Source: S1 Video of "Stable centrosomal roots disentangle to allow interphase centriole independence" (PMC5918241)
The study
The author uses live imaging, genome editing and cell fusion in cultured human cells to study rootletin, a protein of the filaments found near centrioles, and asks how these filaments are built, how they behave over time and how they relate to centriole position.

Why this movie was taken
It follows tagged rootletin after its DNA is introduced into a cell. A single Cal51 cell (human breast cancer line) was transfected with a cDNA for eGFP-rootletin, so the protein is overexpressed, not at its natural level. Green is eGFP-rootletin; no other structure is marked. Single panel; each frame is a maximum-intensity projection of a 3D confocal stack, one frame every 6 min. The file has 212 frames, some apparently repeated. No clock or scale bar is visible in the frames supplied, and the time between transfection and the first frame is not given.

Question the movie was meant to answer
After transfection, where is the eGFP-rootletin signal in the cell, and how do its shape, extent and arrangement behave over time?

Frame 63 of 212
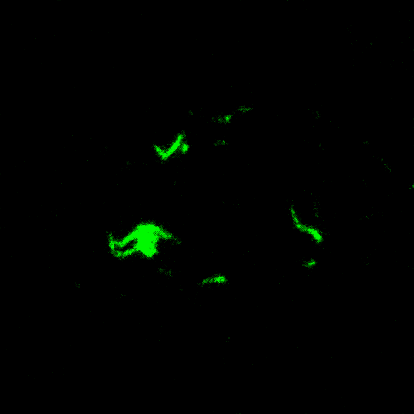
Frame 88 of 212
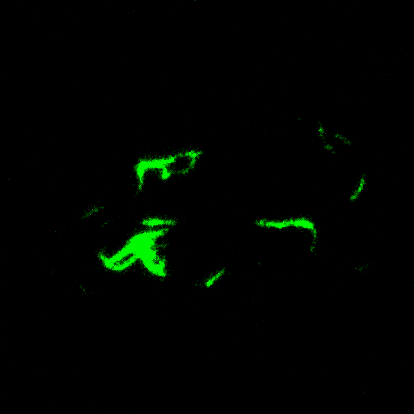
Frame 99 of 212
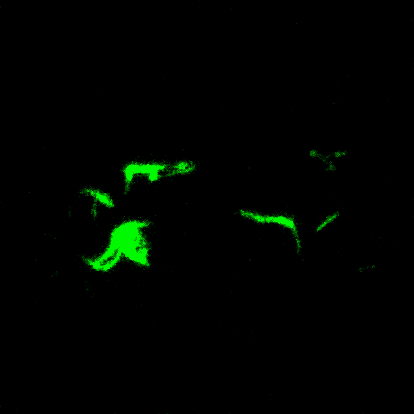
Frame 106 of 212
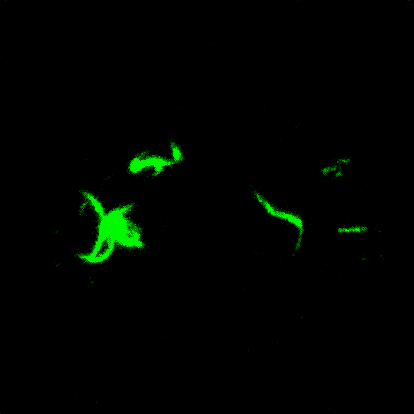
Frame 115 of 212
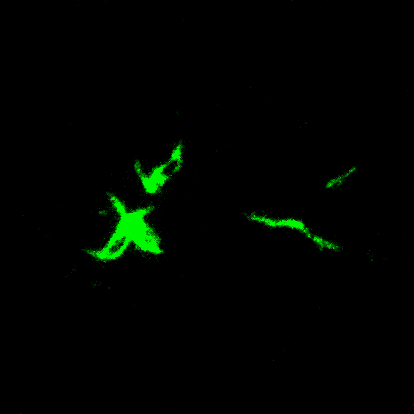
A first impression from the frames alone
Fibres seem to brighten and thicken while keeping nearly fixed lengths, and lengthen in steps by joining. Seen, by eye: the inner segment of the distant fibre has a similar end-to-end length at 67, 88, 117, 159 and 206, while it becomes much brighter and thicker. After the rod is added at about 115, the outer segment also stays similar in length. The outer rod is about as long at 206 as at 122 although brighter. Inference: new protein may add mainly along the sides or throughout the fibre, rather than at the ends, so length is set early and rises mostly when pieces join. That differs from simple tip-growing filaments and might reflect the staggered lateral packing of coiled coils. Tilt and display saturation limit the measurement.

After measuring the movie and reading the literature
Some rootletin rods thicken without clear lengthening
In one cell making extra tagged rootletin, two free rods of this protein gained about one and a half to two times as much signal over hours with no clear gain in length, but the larger fibre lengthened early and then slowly, so this is not shown to be a general rule.

Rootletin is a coiled-coil protein that builds fibres attached to centrioles. Here one cell makes too much tagged rootletin and free rods appear. The first reader proposed that rods brighten at fixed length and lengthen only when pieces join. The deciding tests, labelling new protein and measuring in 3D, cannot be run on this file. The reader's own refuter, steady lengthening between joins, is partly met: the distant fibre lengthened by about 0.6-0.9 px per hour after joining, roughly 6-8% over frames 118-201, more than rescaling its brightness explains at the low threshold. Its inner segment also grew from 42 to 54 px before frame 80, and its dim tail from about 19 to 26 px before the join. A third, very dim rod seemed to lengthen too, although detection limits that case.

What does hold is narrower. In 2 of 2 contour-traced free rods, signal rose with no clear gain in length. Rod 1 kept its half-maximum length for 3.5 h while signal rose 1.56-fold. Rod 2 stayed near 26-33 px while signal doubled, then levelled off. Both gained along most of their profile. They are almost unsaturated, background is steady and no frames repeat, though black-level clipping inflates the folds. After frame 80 the fibre's inner segment changed by about 5% in length while its density rose 26%, a lower bound because of saturation.

The join at 115 was mostly side-by-side. A thin tail was already there, and the incoming rod lay along it. Outer length went from 26 to 29.5 px while outer signal rose four- to five-fold. This is one event. The fusion that the paper marks with arrows is a different one and was not tested.

The best reading is that these two rods gain material along their length, with slower lengthening elsewhere. Whether single subunits insert or small strands pack on the sides is untested. Merging fragments and rods that open into strands favour strands.

The paper describes extension and coalescence, frequently end-on, and shows parallel strands in S2 Fig. A later review allows lateral or end-on binding, and cryo-tomography shows laterally connected bundles that split and merge. Side-by-side association is therefore expected. What remains as new is a small live measurement in one overexpressing cell. S6 and S7 show endogenous roots that do not grow and cannot test it.

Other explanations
1. Tip growth, partly hidden by tilt or threshold. Against: no half-max trend in rods 1 and 2. For: slow lengthening of the fibre, growth of its tail, and the third dim rod. 0.15 as the main source of brightening; likely as a smaller parallel process.
2. Display, gain or focus drift. Against: steady background and unequal gains (rod 2 doubles while the fibre gains about 20%, though the fibre is partly saturated). For: black-level clipping exaggerates folds in dim objects. 0.1.
3. Capture of visible or sub-visible fragments along the side. For: seen at 94-106 and 115. Not separable here from single-subunit addition. 0.5.
4. Loose rods compacting or rotating in z. Strands visibly close up, but this should not double summed signal. 0.1.
5. Lengthening in steps by end-to-end joining (first reader; the paper says frequent end-on fusions). Against: at 115 the tail was there first. Not excluded for other events: small captures near 62-69, and the fusion arrowed in Fig 2A (fibre to main aggregate), which I did not measure.

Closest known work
Nearest, opened: PMC5918241 (source). Same movie; progressive assembly, extension and coalescence. Left as new: measured signal gain at near-constant length in two free rods, and the 115 join being side-by-side.
PMC11623930 (opened, passages): cryo-ET of rootlets as laterally connected bundles whose filaments split and merge. Same lateral principle; purified, static, no growth data.
PMC8435291 (opened, passages): Mahen review; rootlets may bind laterally or end-on, and EM shows neighbours aligned with striations in phase. So side-by-side association is already known; no growth-mode measurement found.
PMC5216331 (opened, passages): overexpressed rootletin makes striated filaments; fixed cells.
PMC2816638 (opened, passages): crescentin-GFP exchanges subunits with no polarity; other protein.
PMC9674981 and PMC4909217 (abstracts only): vimentin-type lateral association, then end-to-end annealing; in vitro.
PMC2171225 (Bahe 2005): tried, not in the open collection.

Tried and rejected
Stretch-fitting of whole-fibre profiles hit its bounds because edge detection jumped between kink and tip; replaced by a restricted kink search, which fails after frame 190. The first threshold control was spoiled by untrimmed profiles in one window; the trimmed version is used. The rise in pixel width (FWHM about 3.6 to 4.2-5 px) is weak evidence: near resolution (about 2.5 px) and affected by clipping and loops. Mass balance at the join does not close (rod 15-17k, fibre gain about 26k); I infer clipped dim pixels. My first wording that gain is weakest at the tips in general is withdrawn: it holds only for the near-end bins of rod 2. My first estimate for the general claim was too high, because it left out the fibre's slow lengthening and the third rod.

